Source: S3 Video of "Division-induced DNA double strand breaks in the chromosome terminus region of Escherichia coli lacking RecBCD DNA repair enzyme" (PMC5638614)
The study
The authors follow the region of the circular E. coli chromosome opposite the replication origin in recB mutants, using sequencing and live-cell microscopy, and test which cellular processes influence what happens to it.

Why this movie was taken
To examine the role of replication termination. The cells are tus recB double mutants: they lack RecB and also Tus, the protein that binds Ter sites and stops replication forks there. Cells constitutively make yGFP-ParB (green), which binds a parS site inserted at ydeV, between dif and TerC and about 10 kb from each, so each copy of this locus appears as a bright green focus. Cells grow on an M9 glucose agarose pad at 30°C, one image every 10 min. Single panel; the purple surround is probably the bright-field image. The printed number is the frame number (1 to 32). Yellow stars are the authors' annotations. Scale bar 2 µm.

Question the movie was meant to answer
How do the number and position of foci in each cell behave as tus recB cells grow and divide over several generations?

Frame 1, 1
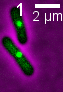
These two E. coli cells each carry a circular chromosome whose terminus is now held near midcell, apparently as one copy or as copies still too close to resolve. yGFP-ParB binds parS at ydeV and gathers there, so each cell shows one compact focus, while unbound protein gives the dimmer cytoplasmic signal, stronger in the longer cell.

In normal E. coli, two forks leave the origin and meet opposite it, where Tus bound to Ter sites forms a fork trap. The terminus is copied last. MatP helps keep the sister termini together near the division site, then FtsK moves DNA across the septum and XerCD acts at dif, so each daughter inherits one copy close to its new pole. RecBCD processes double-strand DNA ends and loads RecA for repair; without it, a broken end cannot be repaired this way and is open to degradation by other nucleases.

The experiment asks whether the terminus is still inherited faithfully without RecB, and whether Tus-dependent fork arrest matters to its fate. A cell losing its focus would suggest loss of the locus, though a focus can also vanish by moving out of focus.

The cells are about 3 and 3.6 µm long. The shorter is unconstricted and the longer is only about a tenth narrower at midcell, so division is at most just beginning.

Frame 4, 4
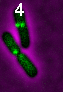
The longer cell has nearly finished dividing, and its terminus locus has gone visibly to only one side. Its envelope narrows clearly at midcell by clock 3, by nearly a fifth, and by about a third at clock 4, consistent with the FtsZ-based division machinery building a septum. The single focus stays at the constriction, then by clock 4 lies in one daughter beside its new pole. The sibling has only diffuse yGFP-ParB and at most a weak patch by its own new pole, so its parS copy may be missing, though an out-of-focus or weakly decorated copy, or two unresolved copies in the focus-bearing daughter, would look the same. If it is missing, a terminus broken around septation and degraded without RecBCD repair is one possibility; the movie does not show a break.

The other cell has duplicated the locus: its focus becomes two-lobed by clock 2, looks faint and spread at clock 3, and resolves into two foci at clock 4. These lie across the cell's width near midcell, so the sister copies have come apart but not yet moved toward opposite daughters. Replication of this locus without Tus is therefore evident here.

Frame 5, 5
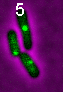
The sister copies of the terminus in the undivided cell have come back together, or at least overlap: the two foci lying across its width are now one large, very bright focus near midcell. Two ParB-coated parS sites within the resolution limit would look like this, and so would sisters stacked along the viewing axis. Both fit copies that still move locally while held in the midcell zone, probably by MatP or residual links between the sisters. Fusion here is not evidence of loss, and the cell shows no clear constriction.

The other pair now has rounded new poles and bends at the junction, so septation is complete or nearly so. One daughter keeps its focus at the new pole. Its sibling, which looked empty at clock 4, now shows a faint focus nearer its middle, weakening the earlier suggestion of a missing copy. That copy was probably out of focus, though so weak a signal needs to persist to be convincing.

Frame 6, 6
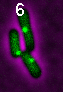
Both daughters of the first division have inherited the terminus. The sibling's faint focus persists in the same region and is now compact and brighter, so it very probably marks a real parS copy. The clock 4 suggestion that this daughter lacked the locus now looks wrong; its copy was probably out of focus or only weakly decorated by ParB. This division therefore shows no terminus loss.

The sisters sit differently in their cells. One copy remains close to its new pole, at the side facing the sibling, while the other lies about a third of the way along its cell. In normal E. coli the terminus starts at the new pole and later moves to midcell, so the second copy may simply be further along that path.

The older undivided cell lengthens slightly, and its end now meets the neighbouring daughter. Its terminus still forms one bright focus near midcell, now by the side wall. Without visible constriction, its sister copies, probably unresolved, have not been partitioned.

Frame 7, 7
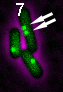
The undivided cell now shows its two sister copies of the terminus separated along its length, one on each side of midcell. The single bright focus has resolved into two of similar brightness (the authors' arrows point to them), supporting the reading that it held two unresolved, ParB-coated parS sites rather than one after a loss. At clock 4 the sisters lay across the cell's width; now they lie along the division axis, so each could pass to a different daughter. They remain only about a tenth of a cell length apart with no clear constriction, so MatP or residual sister links probably still hold them near midcell, and FtsK may not yet have acted.

In the left daughter, the locus has left the new pole, moving inward and to the opposite side wall, as expected for a terminus heading toward midcell. Its sibling's focus is brighter and in nearly the same place, strengthening the case that both daughters inherited the locus.

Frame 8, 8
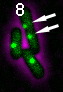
The sister copies of the terminus in the undivided cell are now segregating: the two ParB-marked foci have moved from about a tenth to about a quarter of the cell length apart, one on either side of midcell. Such a clear separation within 10 minutes suggests that whatever held them there, probably MatP or residual sister links, has largely let go. FtsK translocation toward dif could drive this, but FtsK usually acts as the septum forms and I see no clear constriction, so release and nucleoid separation are equally possible. Each future daughter is now set to receive one copy, without Tus or RecB.

In the left daughter, the locus continues inward from the new pole, from roughly a quarter to over 40% of the cell length, nearing midcell. Its sibling's locus stays just short of midcell. Both foci look larger and brighter, which could reflect better focus, more bound ParB or newly replicated, unresolved sisters.

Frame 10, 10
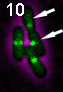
The undivided cell is now dividing between its separated termini, giving each daughter one copy. Its envelope begins to narrow between the two ParB-marked foci at clock 9, and by clock 10 it is deeply pinched and bent there, although the daughters may still be joined. The sisters had moved apart before any visible constriction, so septum closure did not start their separation; FtsK may still help clear remaining terminus DNA. The copies then behave differently: one stays near its new pole, while the other has already moved to about the middle of its daughter. The polar focus is dimmer, probably from less bound ParB or a shift in focus, so this is not evidence of loss.

The left daughter has now duplicated its terminus locus. Its single focus resolves into two across the cell's width near midcell, as in the other lineage at clock 4, supporting the idea that its large focus at clock 8 held unresolved sisters. Its sibling still shows one bright focus near midcell.

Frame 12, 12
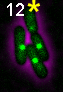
The new daughter the authors have starred may be starting to lose its terminus. Its ParB focus moves back against the closing septum at clock 11, from about 0.5 to 0.2 µm away, and shrinks to a dim point, then a faint smudge by clock 12, while its sister's copy stays bright and settles at midcell. Weakening over three successive frames makes my clock 10 reading of a harmless dip less secure. The copies had already separated, so the locus was inherited and then weakened around septation; its return to the septum suggests that linked DNA may still have been held there. One possibility is a double-strand break near the new pole: without RecBCD repair, other nucleases could erode the parS region and remove ParB's binding sites. A faint focus remains, however, and drift out of focus is still possible, so loss is not established.

The left cell's sister termini stay side by side at clock 11, then appear as one bright focus near the side wall at clock 12. As in the other lineage at clock 5, they are probably sisters held together near midcell. The remaining cell keeps one bright midcell focus, without visible constriction.

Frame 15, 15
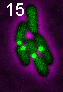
The starred daughter has probably lost its terminus locus. Its ParB focus fades to no more than an indistinct patch at clock 13, and only diffuse yGFP-ParB remains at clocks 14 and 15. Its sister keeps a bright focus, so the label still works. Degradation from an unrepaired break near the new pole would remove parS this way, although the break is not seen and a copy out of focus remains possible. Absence of Tus has evidently not prevented this apparent loss.

The left cell instead partitions its termini. Its single focus resolves into two along the length at clock 14 as the envelope begins to pinch; by clock 15 the pinch is deep, with one copy beside each new pole. This confirms that the clock 12 focus held two sisters.

The middle cell now constricts too, but its one focus remains at the constriction, by the side wall. Its sister copies, if both are present, are still unresolved, and their inheritance is undecided.

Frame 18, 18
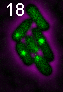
The middle cell has passed a terminus copy to each daughter, but one copy then becomes hard to detect. Its single focus at the constriction splits into two at clock 16, one on each side of the septum, so it held unresolved sisters. Unlike the other lineages, these were resolved only once constriction was well advanced, when FtsK could be moving them apart. The upper daughter's ParB signal then spreads into a dim patch at clock 17 and remains weak near the new pole at clock 18. The lower daughter keeps a small, dimmer focus. This could be a second loss beginning after septation, but so broad a patch also fits a copy out of focus.

The starred cell still has no focus, now for several frames, strengthening the case for loss. In the left pair, both copies persist after division: the lower one moves inward to about 40% of its cell's length, on the normal path toward midcell, while the upper one stays within the quarter or so nearest its new pole. The starred cell's sister keeps its bright focus near midcell.

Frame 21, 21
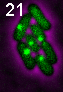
The middle lineage has retained its terminus in both daughters. In the upper one, the dim ParB patch becomes a compact focus short of midcell at clock 19, then lies at or just past midcell at clocks 20 and 21, so the possible second loss I raised at clock 18 now looks wrong. The lower daughter keeps its focus near the new pole.

The starred cell's sister now divides. Its envelope pinches and bends at midcell, with one bright focus just on the upper side and only a faint patch in the lower daughter. Unresolved sisters, a copy out of focus or a new loss could all explain this; similar asymmetry has twice proved temporary. Diffuse yGFP-ParB has nearly doubled in the upper daughter since clock 20 but hardly risen in the lower, so the two are probably sealed off and ParB may be coming off DNA in the upper one. The starred cell still lacks a focus and stays about 1.9 µm long; in recB cells, loss of this locus takes the neighbouring hipAB toxin-antitoxin genes with it and stops proliferation (PMC5862497).

In the left pair, the upper copy moves from near the new pole to midcell between clocks 19 and 20. The lower locus resolves into two at clock 20, then appears as one large focus, as expected for replicated sisters still held near midcell.

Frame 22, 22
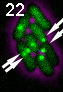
Both daughters of the starred cell's sister now hold a visible terminus copy, so the complete absence I considered for the lower one at clock 21 looks wrong. A compact ParB focus lies beside the new pole of the upper daughter, and a second, similarly bright one sits by the side wall of the lower daughter, about a fifth of the way in from its new pole. The clock 21 focus may have held both sisters until one crossed late in septation, perhaps moved by FtsK, or the lower copy may have been out of focus. The daughters still differ, however: diffuse yGFP-ParB in the upper one is now nearly three times that in the lower. Release of ParB from DNA there could do this, so a visible focus does not prove that the surrounding terminus is intact.

In the lower left cell, the large focus resolves into two, mainly across the cell's width near midcell. This supports the reading of replicated sisters held there, probably by MatP or residual links, and not yet partitioned. The authors' arrows mark both pairs.

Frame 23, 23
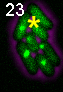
The upper daughter of the newly divided pair has apparently lost its terminus. Its compact ParB focus was bright beside the new pole at clock 22 and is now gone, leaving only strong diffuse yGFP-ParB, while its sister keeps a focus near its own new pole. The authors' star now sits over this daughter, covering part of it but not the new pole. A visible focus at clock 22 thus did not mean stable inheritance; the diffuse signal that had already risen there fits ParB leaving a locus under attack.

As in the first loss, the locus disappears near the new pole after septation, but here within one 10 min interval. Septum closure on terminus DNA could leave an end that nucleases erode without RecBCD, though no break is visible and the copy may be out of focus.

The lower left cell's sisters merge again without being partitioned. In the middle lineage, the lower copy moves toward midcell, while the upper becomes a dim, displaced patch of uncertain fate.

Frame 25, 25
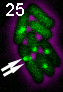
The lower left cell is now dividing with both sister copies of its terminus still at the septum. Its single bright ParB focus stays compact at midcell at clock 24. By clock 25 the envelope is clearly pinched there, and the focus has resolved into two, lying across the cell's width in the plane of constriction, one brighter than the other. So the copies have come apart without yet being assigned to opposite daughters. FtsK, which works at the closing septum, may still move one to each side; DNA left there could instead be damaged as it closes, though no damage is visible.

The newly focus-less daughter still shows only diffuse yGFP-ParB, as does the first starred cell, making the second loss more likely. By contrast, the dim patch in the central cell becomes a compact focus at clock 24 and shifts toward the cell's other end by clock 25, so that locus is retained. In the focus-bearing upper left cell, the focus becomes two-lobed near midcell, probably newly replicated sisters.

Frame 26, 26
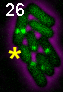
The lower left cell has finished, or nearly finished, dividing, and its upper daughter has apparently lost the terminus. The two ParB-marked sisters that lay in the plane of constriction at clock 25 are now one dimmer focus beside the lower daughter's new pole, while the starred upper daughter has only diffuse yGFP-ParB. That diffuse signal looks stronger than before, as expected if ParB was released from a destroyed parS site. The loss again coincides with septation: a copy still at the closing septum may have been broken, then degraded without RecBCD. Both copies in the lower daughter, or one out of focus, remain possible, since similar asymmetries have reversed. If it lasts, loss will have arisen in descendants of both founder cells, despite the absence of Tus.

The two earlier focus-less cells stay empty. In the upper left cell, the two-lobed focus resolves into two across its width near midcell, supporting replicated, unpartitioned sisters.

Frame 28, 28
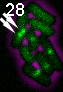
The starred daughter has probably lost its terminus for good: no ParB focus returns at clock 27 or 28, only diffuse yGFP-ParB, as in the two earlier focus-less cells. Its sister keeps the locus, so loss has now very likely arisen in descendants of both founders without Tus. The sister's focus leaves the new pole for near midcell and brightens by clock 27, then stretches into a streak across the cell by clock 28. A newly replicated pair could look like this, but so could two copies inherited together, so missegregation rather than degradation is not excluded.

In the upper left cell, the replicated sisters merge into an elongated focus, then form two touching foci, marked by arrows. They now lie obliquely rather than straight across the cell, perhaps beginning to align with the division axis, but remain held near midcell without clear constriction.

The central cell's locus returns toward midcell, and both cells beside it retain theirs.

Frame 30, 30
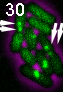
The upper left cell is now dividing with both visible copies of its terminus apparently on the same side of the septum. The sister copies merge into one large, bright ParB focus at midcell at clock 29. By clock 30 the envelope is pinched and bent there, and two foci lie along the upper daughter, the nearer one just inside the constriction. The lower daughter has only diffuse yGFP-ParB, which has risen almost twofold in 10 min while the upper daughter's has not changed. The two foci favour uneven positioning of the sisters, but a sudden one-sided rise like this also accompanied two earlier losses, so ParB may instead have come off a copy in the lower daughter. FtsK could still pull the nearer copy across, or that copy could be broken as the septum closes; neither is seen.

The right-hand cell, in the other lineage, separates its own sisters along its length, one dimmer (right-hand arrows), perhaps as constriction begins. In the lowest cell, the clock 28 streak condenses into one bright focus, leaving its copy number unresolved. The three earlier focus-less cells show no convincing recovery, as expected for permanent loss.

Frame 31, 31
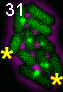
Two divisions have now each given a daughter with no visible terminus, and the authors star both. In the upper left pair, the envelope is nearly closed between the daughters. The lower daughter still has only bright diffuse yGFP-ParB, while the upper holds one bright focus by the side wall, farther from the septum. FtsK has therefore not visibly rescued a copy across. That focus may contain both sisters, meaning missegregation, or one survivor of a pair; the lower daughter's raised diffuse signal tilts this slightly toward a copy lost there.

In the right-hand cell, the sisters had separated along its length, but the dimmer one, near the division plane, vanishes within 10 min as the envelope pinches. The other copy remains as a small, weaker focus farther from the septum. This timing fits breakage and degradation at division, but the diffuse signal rises about equally in both daughters, so nothing marks ParB release on the starred side. If both cases persist, loss will have recurred repeatedly without Tus, so Tus-arrested forks are unlikely to be required. A copy out of focus remains possible after one frame.

The cell above the lowest one now has a two-lobed focus, possibly replicated sisters.

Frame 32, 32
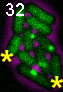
Both newly starred daughters still lack a terminus focus as the movie ends, so their losses now look more likely, though two frames cannot exclude copies out of focus. The upper left cell's sister keeps its locus, which moves farther from the septum, past midcell, and is now partly hidden by the frame number.

On the right, the starred daughter's sister has a brighter ParB focus that lies nearer the new pole, not farther from the septum as at clock 31. The surviving locus probably moved, but it is unclear which copy survived, so missegregation remains as possible as degradation there.

The cell above the lowest one now shows only a broad, dimmer patch, which could reflect a shift in focus.

About half the cells now lack a clear focus, and the three earlier ones have not recovered. Repeated disappearance in one daughter while its sister keeps the locus fits division-linked breakage and degradation without RecBCD. Arrest of forks by Tus is evidently not required.

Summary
E. coli replicates its circular chromosome to the terminus, holds the sister copies near midcell, probably through MatP, then passes one to each daughter as the septum closes. yGFP-ParB on parS reports whether that locus is present. Two founders became ten cells over about 310 min. Without Tus, the locus still duplicated (from clock 4) and was inherited by both daughters in the first division (clocks 4–6) and in those around clocks 15 and 16–21. Copies beside new poles later moved toward midcell.

Five of eight divisions ended with one focus-less daughter. One copy faded over clocks 10–15, another disappeared between clocks 22 and 23, a third daughter was empty from clock 26, and two more from about clocks 30–31. The first three never recovered. In three losses (clocks 21–23, 26 and 30) diffuse yGFP-ParB rose about 1.6- to 2-fold within 10 min in that daughter only, as if released from DNA; the three divisions without loss showed no such one-sided rise. Division-linked breakage followed by degradation without RecBCD fits this, though no break was visible and some asymmetries may reflect missegregation.

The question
The movie answers this clearly for these cells. One midcell focus becomes two, often side by side and repeatedly merging. The copies then either reach both daughters and move inward (clocks 6–8, 15–21), or only one daughter keeps a focus (clocks 15, 23, 26, 31–32). Some losses were visible beside the closing septum or new pole. By clock 32, five of ten cells lack a focus and another has only a broad, dimmer patch.

On Tus, it answers partly: arrest at Ter is not required for apparent loss. The study's companion movies of recB cells with Tus show the same one-daughter loss at division, but a few pedigrees cannot show whether Tus changes the frequency. The two last losses rest on few frames.

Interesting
1. Loss recurs down one line. All three divisions descending from the upper founder gave one focus-less daughter, while the sister kept dividing. In recB cells with Tus, about 18% of divisions start such losses and about 75% of these pass to the next generation, explained by a broken fork that leaves a linear tail on the circular chromosome (PMC5862497). I am fairly confident the same inheritance acts here; the cause is not visible. Test: score many tus recB pedigrees and map DNA copy number.

2. Focus-less cells stop growing. The first stays about 2.0 µm long from clock 14 to 32 and never divides, while its sister's line divides twice. In recB cells, degradation reaching hipAB, next to dif, blocks these cells through the HipA toxin (PMC5862497), the likeliest cause here. Test: delete hipAB and ask whether they divide.

3. Early separation does not ensure retention. The founder's sisters were well apart by clock 8, yet one returned to about 0.2 µm from the septum at clock 11 and faded. A companion recB movie with Tus also shows copies well inside opposite halves, one gone 10 min later. DNA beyond parS may still span the septum. Confidence is low. Test: label dif, flanking loci and FtsZ with faster z-stacks, and block division.

